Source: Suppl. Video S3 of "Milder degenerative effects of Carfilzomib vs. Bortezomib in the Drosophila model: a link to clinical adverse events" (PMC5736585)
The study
The authors feed Drosophila flies one of two proteasome inhibitors used against multiple myeloma, bortezomib (BTZ) or carfilzomib (CFZ), mixed into the culture medium. They compare the effects on proteasome activity, stress responses, heart, mitochondria, climbing and lifespan.

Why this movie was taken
It is one of three representative heartbeat recordings: untreated control (S1), 75 µM CFZ for 14 days (S2) and 5 µM BTZ for 14 days (S3, this movie). In the study these two doses were chosen for similar inhibition of the chymotrypsin-like proteasome activity. The movie is a single colour view, 640 x 480 pixels, with no labels, printed clock or scale bar. No fluorescent marker is mentioned for it. It lasts about 30 s over 461 frames, so about 15 frames per second if played in real time. The available text does not give the fly's strain, sex, orientation or preparation, or point out where the heart lies in the frame.

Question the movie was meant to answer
How does the heart beat, in rate and regularity, in a fly fed 5 µM BTZ for 14 days?

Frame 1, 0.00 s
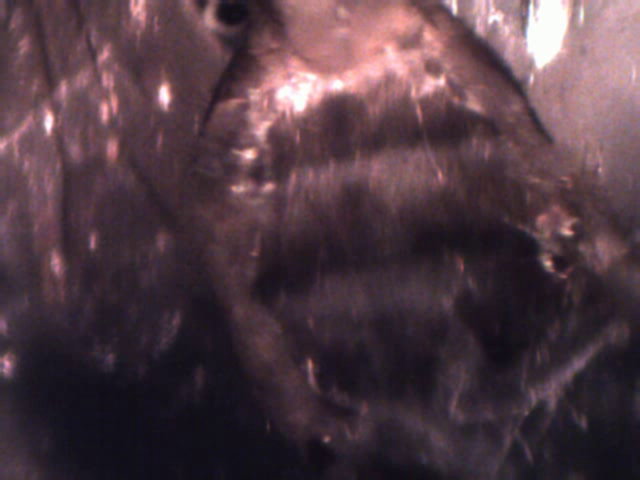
The heart of this fly is a thin muscular tube that normally lies just under the dorsal abdominal wall, along the midline. The abdomen fills the view, its segments marked by dark pigment bands across the cuticle, probably the tergites seen from the back. A veined wing appears spread to one side, so the fly is probably intact and restrained.

In *Drosophila* generally, the tube's single layer of cardiomyocytes contracts myogenically: pacemaker activity triggers calcium release, circular myofibrils squeeze the lumen, and calcium reuptake lets it refill through the ostia. Adult hearts beat a few times per second and can reverse pumping direction, moving hemolymph that carries nutrients but not the main oxygen supply, which comes through tracheae.

This constant work depends on mitochondrial ATP and on renewal of worn proteins. Bortezomib blocks the proteasome's chymotrypsin-like site, so 14 days of feeding could leave damaged contractile or mitochondrial proteins in place. The recording tests whether rate or rhythm suffers.

For now, the pigmented cuticle hides the tube's walls, and one still frame cannot distinguish contraction from relaxation or a beating heart from an arrested one. Any beat will probably show as rhythmic shifts beneath or of the cuticle, to be separated from abdominal or gut movements.

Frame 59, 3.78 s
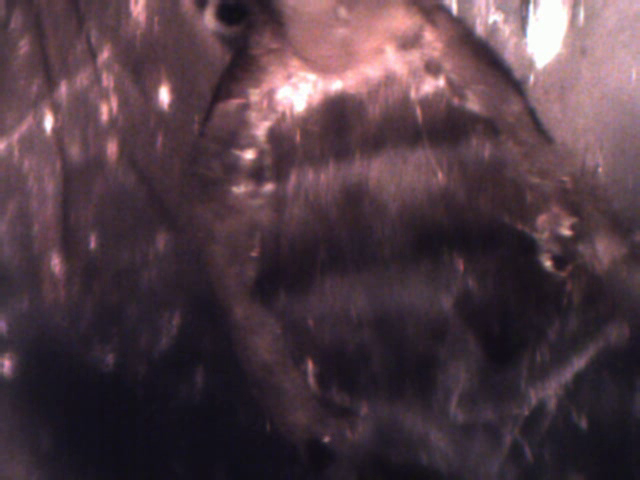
The heart of this fly contracts twice in these 3.8 s, at about 1.1 and 1.5 s, and otherwise rests. Each contraction changes the shading of a narrow lengthwise strip along the dorsal midline, broad at the front of the abdomen and tapering toward the tail, while tissue beside its front end shifts and a pale fold at the tip of the abdomen is pulled forward. The tube itself is not sharply seen, but a tapering midline strip is what a beating heart under the tergites should produce. Each twitch is over along the tube within 0.1–0.2 s, and the fold then slides back more slowly.

The flanks and wing stay still, so the body wall is quiet, probably because the fly is anaesthetised or firmly restrained, and an abdominal contraction is unlikely.

The second beat follows the first by only 0.4 s, then the heart is silent for more than 2 s. Healthy flies usually manage 4–6 beats per second [PMC6447591], so this bortezomib-fed heart is beating rarely and unevenly. Its cells can still contract quickly, which points to gaps in the triggering of beats more than to a slow contraction. That is a guess.

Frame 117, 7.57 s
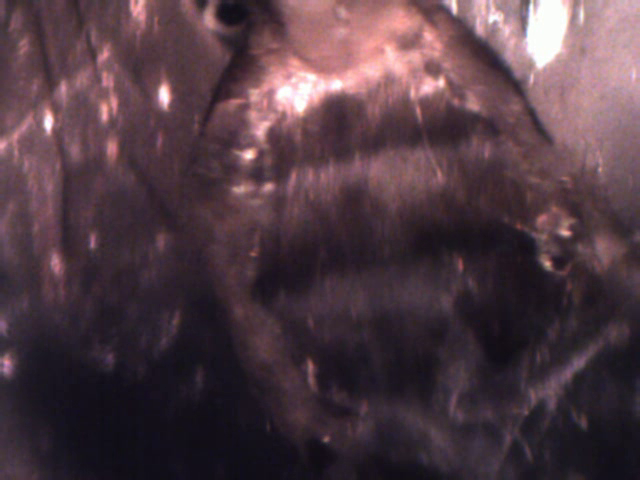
The heart beats four times in this interval, at about 3.9, 5.7, 7.1 and 7.4 s. Two single beats stand alone with nearly 2 s between them, then two come only about 0.3 s apart. An even but slow pacemaker would not produce such spacing, so the rhythm is irregular as well as slow.

At each beat the front of the heart stirs first, followed within about 0.07 s by the whole midline strip and the pale fold at the tip of the abdomen. The contraction therefore appears to run from front to back. The adult fly heart can pump either way, and this order would suit a backward-directed stroke, although flow itself is not visible.

Two successive tergites each carry a darker patch that bulges forward from the pigment band. These probably mark the dorsal midline, and the strip that moves with each beat runs lengthwise beneath them, which supports its being the cardiac tube. Both beats of the close pair move the strip about as much as the isolated ones, so a short rest has not visibly weakened the second. The flanks and wing remain still, so the body-wall muscles are quiet.

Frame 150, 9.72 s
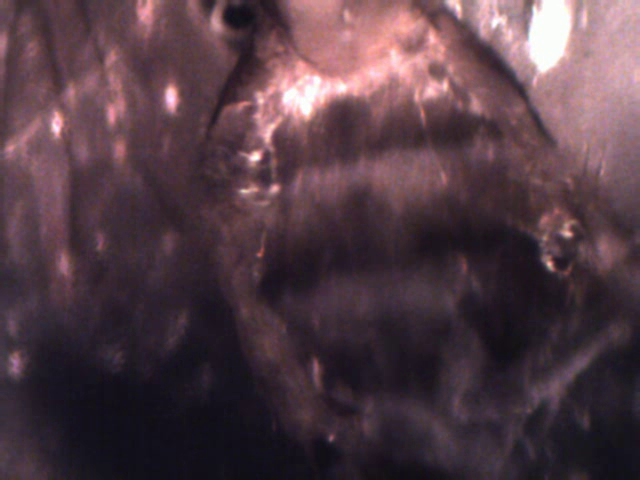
The heart beats three times here, at about 8.0, 9.2 and 9.65 s, so a run of closer beats is under way, with gaps of about 1.2 and 0.45 s. The first is clear: the midline strip changes shading from front to back and the fold at the tip of the abdomen is pulled forward and released. The other two are seen best at that fold, because the whole view is moving.

Between 9.00 and 9.39 s the wing, tergites and flanks also shift the same way, while the flanks sharpen and the wing and mid-dorsal cuticle blur. A heartbeat deforms only the midline tissue and then lets it recover, whereas this shift carries the wing along and does not reverse by 9.72 s. It is therefore almost certainly refocusing or a small bump of the preparation, with a beat falling inside it.

Because the abdomen is domed, its flanks lie below the dorsal midline, so the focal plane has probably moved deeper. The body-wall muscles stay quiet. Whether handling the preparation encouraged the closer beats cannot be told, since two beats 0.3 s apart had already come before it.

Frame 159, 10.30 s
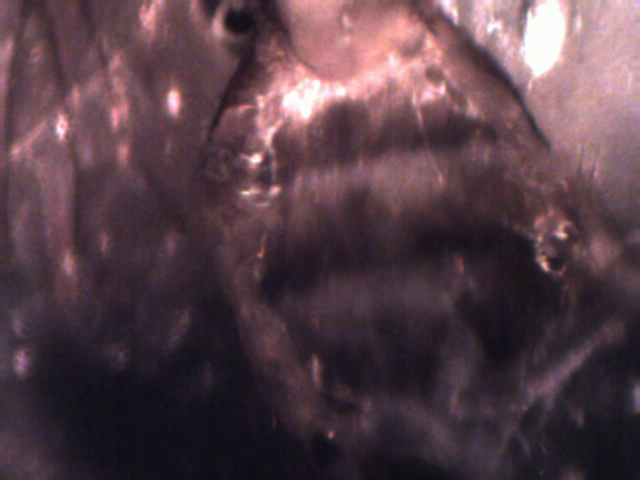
The heart beats once in this 0.6 s, at about 10.2 s, roughly half a second after its previous beat. The fold at the tip of the abdomen jumps forward and eases back, and the midline strip and the tissue beside its front end change with it, while the wing does not jump. Four beats in a row have now come at fairly similar gaps of 0.45–1.2 s, the steadiest stretch so far, yet still well below the 4–6 beats per second usual for healthy flies [PMC6447591].

Separately, the wing, both flanks and the background beside the body draw slightly toward the middle of the view, while the mid-dorsal tergites barely move. A contracting abdomen would narrow without pulling the wing and background with it, so this is a small change of magnification, as happens with continued refocusing. The beat is distinguished from it by being local, sudden and quickly reversed.

The heart is therefore neither arrested nor hidden by the pigmented cuticle. Between its twitches the tube rests, which looks like a long diastole, though filling of the lumen cannot be seen.

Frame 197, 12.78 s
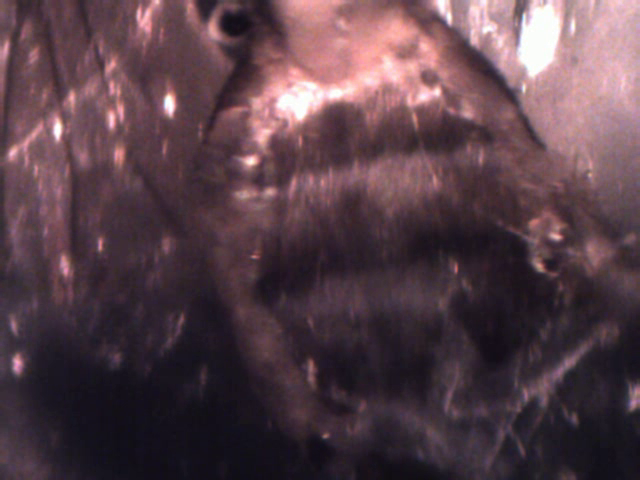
The heart beats at about 10.8 s, 0.6 s after the last, and possibly again, weakly, near 11.2 s. No further contraction can be made out up to 12.78 s, so the run of closer beats seems to have ended. The silence is not certain throughout, because around 11.5–12 s the dorsal surface and the tip of the abdomen are blurred enough to hide a small beat.

The blur comes from the depth in focus. Around 11.5–11.9 s the soft pleural cuticle of the flank is sharp enough to show fine folds, while the wing blurs. By 12.78 s the wing veins and the fine hairs on the dorsal tergites are crisp and the flank has softened. This return supports refocusing over any movement by the fly, whose body-wall muscles stay relaxed.

Clusters of beats followed by rests suggest that contractions are triggered intermittently. Failing pacemaker activity, or excitation that starts but does not spread, could each do this, and surface movement alone cannot separate them.

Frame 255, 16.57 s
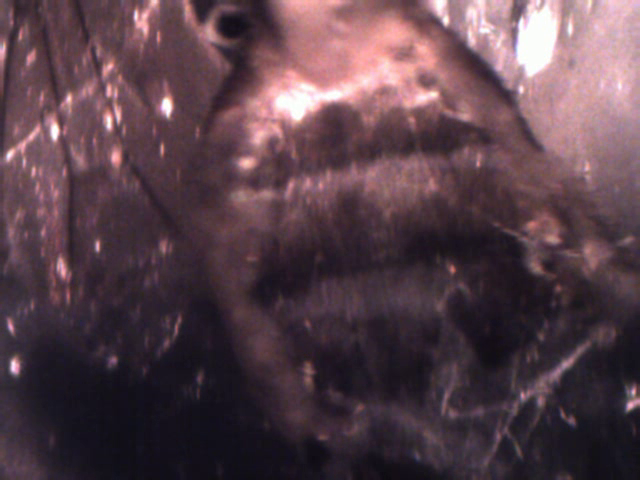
The heart beats at about 13.1 and 14.0 s and then stops for the rest of this interval, at least 2.5 s. Both beats show the same sequence as before: the front of the heart moves first, the midline strip follows, and the fold at the tip of the abdomen is drawn forward and released.

The pause that follows is real at this level of detail. Focus settles at about 14.7 s, and every recorded moment after it shows a still midline, with no smaller beats in place of the full ones. This is a temporary standstill of the heart, well beyond the fraction of a second that a healthy fly heart rests between beats.

From 12.78 to about 14.67 s the wing veins sharpen and the wing, abdomen and background shift together slightly, a further small refocus. It leaves the anterior pigment band with a clearer scalloped edge of rounded lobes. They could be pigmentation or tissue just beneath the cuticle, perhaps fat body. They lie over the front of the heart, where beats disturb the surface most widely, so the tissue there probably rests on or beside the conical chamber.

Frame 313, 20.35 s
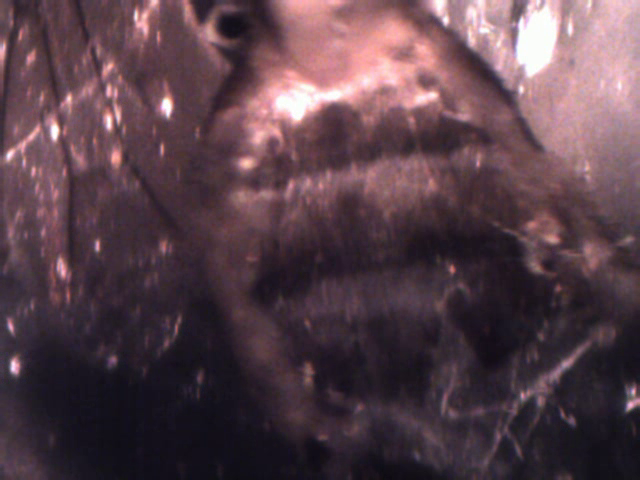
The heart breaks its pause with one beat at about 17.7 s, 3.65 s after the last, and then falls silent again to 20.35 s. This lone beat is as large as any before it: the tissue at the front of the abdomen shifts, the whole midline strip changes shading and the fold at the tip is pulled forward, all within about 0.2 s. After the long rest the heart muscle therefore still contracts strongly and along its full length.

That argues against simple exhaustion or loss of the contractile machinery as the reason for the pauses. Failure to start beats often enough fits better, although a prolonged rest may also let calcium stores or energy recover before the next contraction, and neither is reported here.

Focus and body are steady, and the flank, tergites and wing keep their positions, so neither refocusing nor body-wall contraction explains the twitch or hides others. The midline between beats shows no regular smaller pulse, so these silences are not full-rate beating that has become too weak to see, unless its movements are under about a tenth of a normal beat.

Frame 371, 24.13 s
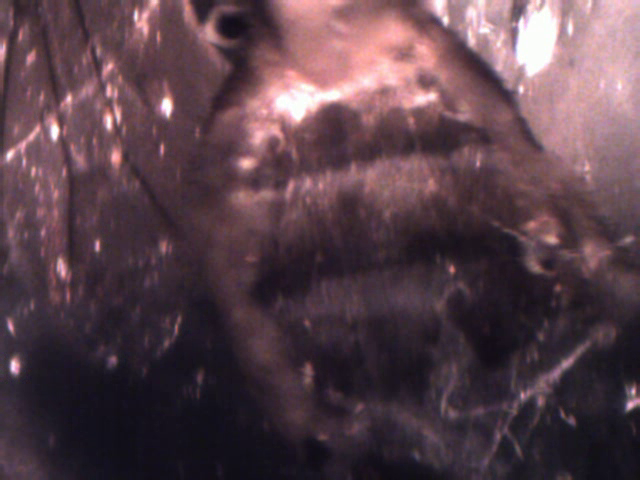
The heart beats twice in these 3.8 s, at about 21.2 and 23.9 s. The gaps before them, 3.5 and 2.7 s, continue the very slow spell, with single full-sized contractions separated by standstill.

At 21.2 s the tissue at the front edge of the abdomen moves before anything else, about 0.1 s ahead of the full contraction of the midline strip. The fold at the tip is pulled forward with the strip and relaxes last. In adult *Drosophila* the heart is widest in the conical chamber, in the first abdominal segments. The pigment band with its lobes probably lies over that region, and contraction here disturbs a wide patch of surface, as a wide chamber would. The beat therefore probably starts near the conical chamber and passes backward. At 23.9 s all parts move in the same frame, so the order is not resolved there.

The flanks and wing do not take part. In mosquitoes, waves of abdominal muscle also run from front to back [PMC2944847], but those move the ventral abdomen, whereas here the motion is confined to the dorsal midline and the tissue at its two ends.

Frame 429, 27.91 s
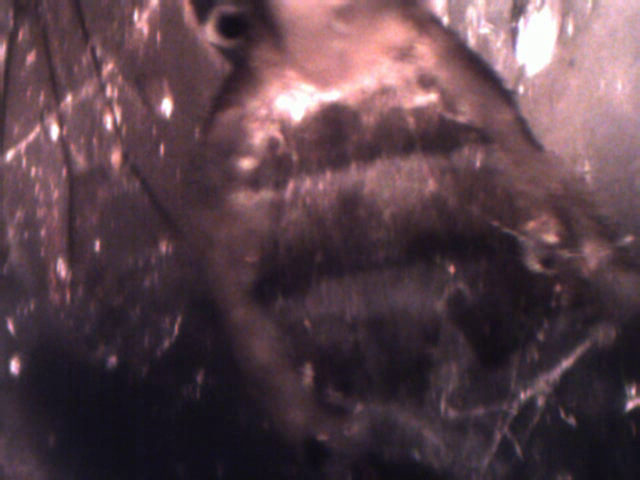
The heart gives a close pair of beats, at about 24.8 and 25.2 s, and then pauses for the rest of the interval, about 2.7 s. The first of the pair is full-sized. The second, 0.4 s later, is weaker: the front of the abdomen and the fold at the tip move, but the middle of the heart strip changes only about a quarter as much.

A weak early beat can arise when the tube has had little time to refill, or when the muscle is still recovering and contracts in part. Early beats at similar or shorter gaps in the first 8 s were full-sized, so the short gap alone does not explain it. Incomplete spread of the contraction is possible, but lumen width cannot be measured through the cuticle.

The pattern of lone beats has thus given way to a pair followed by a pause. Such changing intervals in one fly are arrhythmia and not merely slowing. The posterior tergites, flank and wing stay still, and the thin pale lines between the lobes of the anterior band keep their place between beats, so the body-wall muscles remain relaxed.

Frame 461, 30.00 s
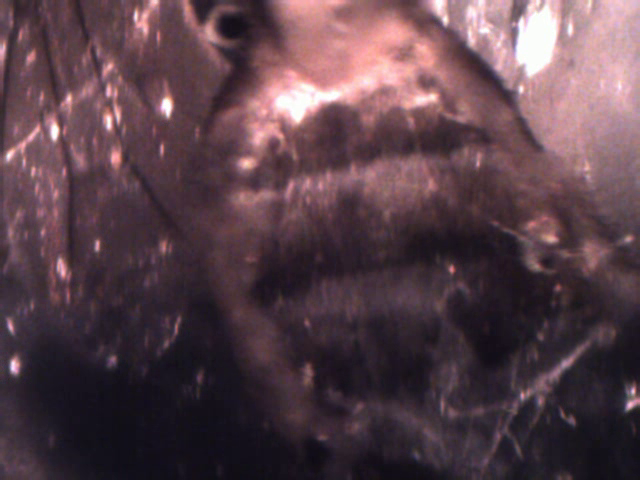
The heart beats three times in the last 2 s, at about 28.0, 28.8 and 29.8 s, so it leaves its pause with a short run at gaps of 0.8–1.0 s. The first beat is strong along the whole midline, the second is clearly weaker in the middle of the tube, and the third is intermediate to full. Beat strength therefore varies along with spacing.

In each, the front of the heart moves first and the fold at the tip of the abdomen is pulled forward and relaxes last. The lobes of the anterior band and the pale lines between them shift briefly with the beat and return. That is the movement expected of tissue lying over or beside a contracting conical chamber.

The tergites, flanks and wing hold their places. At the end of the recording this bortezomib-fed heart is alive and able to contract fully, with a rate of about 0.7 beats per second over the 30 s and intervals from about 0.3 to 3.7 s. The movie shows this failure of rate and rhythm. It does not show whether damaged cardiomyocyte proteins, mitochondria, anaesthesia or another cause lies behind it.

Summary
The adult fly heart is a myogenic tube beneath the dorsal abdominal wall. In *Drosophila* generally, calcium-triggered cardiomyocyte contraction squeezes hemolymph along, and relaxation refills the tube through the ostia. Sustained beating needs mitochondrial ATP and renewal of damaged proteins. In other work, knocking down a ubiquitin-conjugating enzyme in the fly heart lowered cardiac output and slowed relaxation [PMC5242305], so proteasome inhibition by bortezomib could plausibly impair the beat.

In this movie the heart does beat, but seldom and irregularly. Each beat is a twitch of 0.1–0.2 s in a tapering strip along the dorsal midline. The front of the strip usually moves first, the rest follows about 0.07 s later, and a fold at the tip of the abdomen is pulled forward and relaxes last. The flanks and wing do not move with the beats, so this is almost certainly the heart and not an abdominal contraction. Between about 9.1 and 14.7 s the wing, abdomen and background also shift together as the focus is changed, but beats remain recognisable in most of that stretch.

Twenty-one clear beats occur in 30 s, with one more possible near 11.2 s. They come singly, in close pairs and in short runs, separated by standstill. The longest pauses lie between 14.0 and 17.7 s and between 17.7 and 21.2 s. Most beats are full-sized even after a long rest, while those at 25.2 and 28.8 s are weaker in the middle of the tube.

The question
This fly's heart beats slowly and arrhythmically, if the file plays in real time: about 0.7 beats per second (roughly 42 per minute), with intervals from about 0.3 to 3.7 s. Healthy flies usually show 4–6 beats per second [PMC6447591]. The untreated fly in S1 beats almost without a pause for its whole recording, at no fewer than about 3.7 beats per second as sampled here. The carfilzomib-fed fly in S2 behaves differently again: it beats rapidly until about 6 s, stands still for roughly 13 s, and resumes at about 20 s. This bortezomib-fed heart instead gives scattered beats with pauses of up to 3.7 s. Each treatment is represented here by one fly, so these movies illustrate a difference but cannot establish the drug's average effect.

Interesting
1. The beats are rare but mostly strong, even after 3.65 s of rest. This suggests that starting or spreading the beat fails more than contraction itself; my confidence is moderate. Recording calcium or membrane voltage in the cardiomyocytes of treated flies would show whether silent periods lack excitation or whether excitation occurs without contraction.

2. The front of the heart usually moves first, so contraction probably runs backward from near the conical chamber in this recording. I am fairly confident of the order but not of the flow, since the lead is only about one frame. High-speed filming with tracer particles in the hemolymph would show whether blood is pushed toward the tail, and whether bortezomib reduces normal reversals.

3. Two early beats, at 25.2 and 28.8 s, are weak in the middle of the tube, although early beats in the first 8 s are not. Poor refilling or incomplete spread could explain this, with low confidence. Optical coherence imaging of the lumen, with control and treated flies under identical anaesthesia, would separate the two and test whether anaesthesia contributes to the slowing.

